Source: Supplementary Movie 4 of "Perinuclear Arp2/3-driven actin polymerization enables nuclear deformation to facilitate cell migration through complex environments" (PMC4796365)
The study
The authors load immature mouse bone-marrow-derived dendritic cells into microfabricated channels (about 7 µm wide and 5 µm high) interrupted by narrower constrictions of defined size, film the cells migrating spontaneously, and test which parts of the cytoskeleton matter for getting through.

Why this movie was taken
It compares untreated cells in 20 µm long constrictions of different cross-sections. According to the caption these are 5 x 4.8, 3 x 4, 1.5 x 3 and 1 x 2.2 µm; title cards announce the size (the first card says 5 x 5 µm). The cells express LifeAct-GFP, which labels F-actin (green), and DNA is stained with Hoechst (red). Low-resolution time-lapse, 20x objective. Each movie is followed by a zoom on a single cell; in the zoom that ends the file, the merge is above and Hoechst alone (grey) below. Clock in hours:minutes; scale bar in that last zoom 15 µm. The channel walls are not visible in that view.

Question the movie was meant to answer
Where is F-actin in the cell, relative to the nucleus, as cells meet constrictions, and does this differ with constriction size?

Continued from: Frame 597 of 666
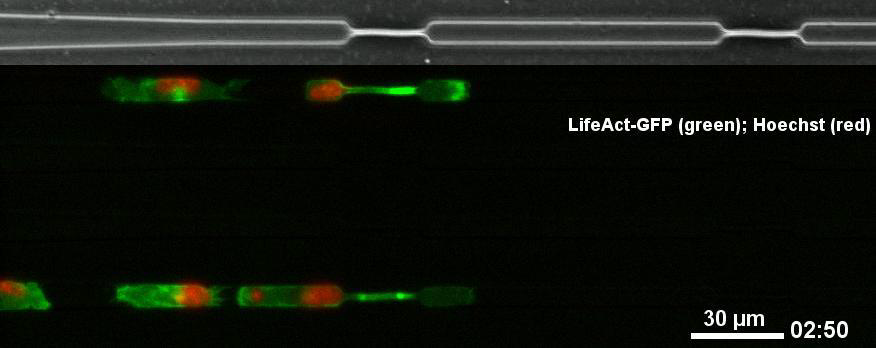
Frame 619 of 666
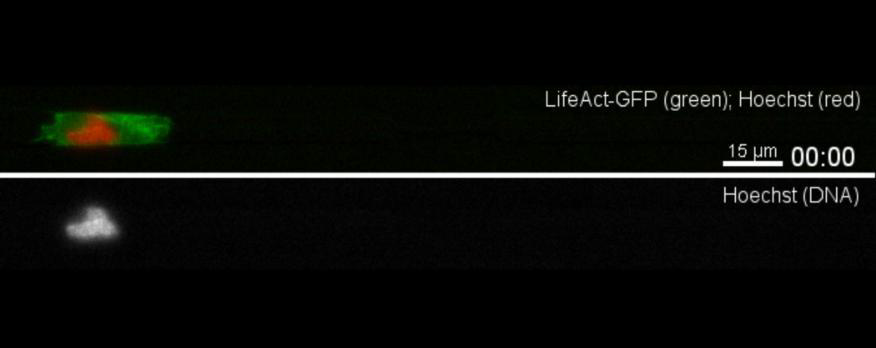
The dendritic cell chosen for the 1 x 2.2 µm zoom is probably still in the wide channel, since its cytoplasm is full-width along the body with no thin protrusion. The walls are not visible, so its distance to the gap is unknown. The nucleus sits toward the end with ragged, thin strands, probably retraction fibres. LifeAct-rich, textured cytoplasm extends about 13 µm beyond the nucleus at the blunter end, suggesting an actin-rich front for protrusion or macropinocytosis. Direction still needs a second time point.

Hoechst shows an irregular nucleus about 14 µm long, with a lobe toward the presumed rear, so once more nuclear shape varies without squeezing. F-actin is not concentrated around the nucleus, giving a baseline for asking whether actin fills the gap before the nucleus enters. Given how often nuclei stalled in the wide view, passage here would show that this gap can be crossed, not how often.

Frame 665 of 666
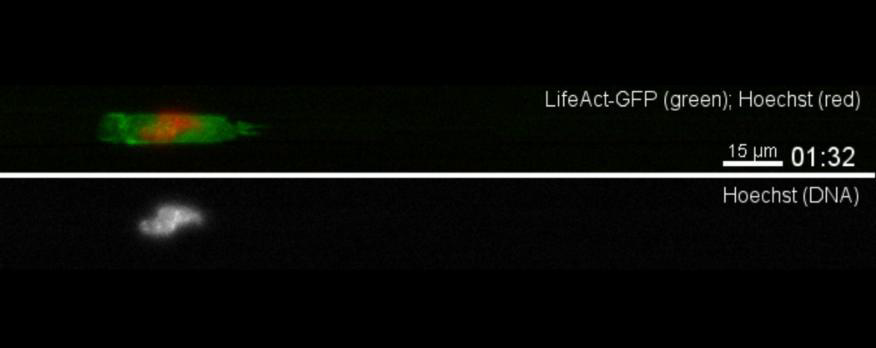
The dendritic cell threads its nucleus into the 1 x 2.2 µm gap, confirming its heading, but fails to complete the passage. A plump rear lobe with a thread is present at 00:16. The tip gains only about 3 to 4 µm by 00:28, then spans the gap by 00:44 as a roughly 34 µm dumbbell. The rear lobe keeps emptying: at 01:04 it holds about a tenth of the Hoechst signal and the front lobe about 40%. At 01:08 chromatin is already flowing back, and by 01:12 the whole nucleus lies before the entrance. That nucleus carries the leader's Hoechst total, about 20% above its follower's, so the leader withdrew after nearly an hour inside.

LifeAct-rich F-actin lines the thread at 00:16, then from 00:20 is brightest just ahead of the tip, about twice the level beside the thread. It dims there at 01:08 as the nucleus reverses. This fits actin helping to push or hold the nucleus, but it does not ensure passage.

A follower touches the leader's rear by 00:48 and two more cells queue by 01:08; crowding may have contributed, though all are moving back by 01:16. By 01:32 the leader has retreated about 40 µm, trailing strands toward the gap. It is probably the nearly threaded nucleus of the wide view, not an independent case.

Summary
Immature dendritic cells move through confined channels by extending actin-rich fronts, contracting the rear (known from other work; myosin is not imaged here) and carrying along a stiff nucleus. Soft cytoplasm usually enters gaps first, so the nucleus sets the difficulty.

At 5 x 5 µm, cells cross in both directions; the zoomed cell passes two gaps in 28 minutes, each within 4, with F-actin mostly cortical or polar. At 3 x 4 µm, passage remains fast, about 190 µm in 24 minutes in the zoom, with the nucleus stretched to about 20 µm and compact again by 00:12; setbacks follow head-on meetings. At 1.5 x 3 µm, the nucleus becomes a thread about 30 µm long flanked by F-actin; the zoomed cell needs 52 minutes for two gaps, and several other nuclei thread far in and then withdraw. At 1 x 2.2 µm, no nucleus is seen to complete passage. One spans the gap for about half an hour as a dumbbell, then flows back out; the zoom probably shows the same cell.

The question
F-actin position does differ with gap size. In the widest gaps it stays mainly at the cortex and poles (frames 141, 177), although one cell's patch overlaps its nucleus (123). From 3 x 4 µm downward it gathers beside the squeezed nucleus or just ahead of it, inside the gap (255, 289, 393, 491, 665). Per pixel, LifeAct over a nucleus in a gap is about 0.8 of the level in the rest of the cell at 5 x 5, 1.0 at 3 x 4 and 1.2 at 1.5 x 3 µm, against about 0.9 outside gaps. At 1 x 2.2 µm it is brightest just ahead of the nuclear tip.

The pattern is not exclusive: actin also trails nuclei (491), persists after a nucleus leaves (393), and fills gaps without nuclear entry (595). In one 1.5 x 3 µm lane it fills the gap before the successful entry, but after a first nuclear lobe had already probed (443). Repeated frames of few cells, low resolution, no volume marker and no perturbation mean that the movie shows association, not that this actin deforms the nucleus. Elsewhere, dendritic cells guided through constrictions also gather actin ahead of the nucleus, more strongly in narrower ones [PMC12307229].

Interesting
1. Threading is reversible. Nuclei spanning a whole gap flow back within 4 to 8 minutes, at 1.5 x 3 µm (after 01:10, 02:22 and 03:14) and at 1 x 2.2 µm (zoom, 01:04 to 01:12). The withdrawals are clear; whether nuclear elasticity, loss of actin or myosin drive, or repolarisation causes them is not. Test: image myosin and F-actin through withdrawals, with lamin A/C depletion.

2. F-actin fills 1 x 2.2 µm gaps while the nucleus waits several µm behind (00:30, 01:54), so no nuclear contact seems needed. This agrees with compression-triggered actin pools that still deform the surroundings in enucleated dendritic cells [PMC12307229]. Test: image enucleated cells in these gaps, with a cytosolic volume marker and Arp2/3 or Cdc42 inhibitors.

3. Cells that meet often reverse: at 3 x 4 µm a threaded nucleus backs out before an oncoming cell (01:00 to 01:08), and at 1.5 x 3 µm a dense actin band forms at contact (04:10) before the cells part (04:18). This suggests contact-induced repolarisation. Confidence is moderate, because other reversals have no visible partner. Test: score reversals with and without contact in equal gaps, using faster imaging.

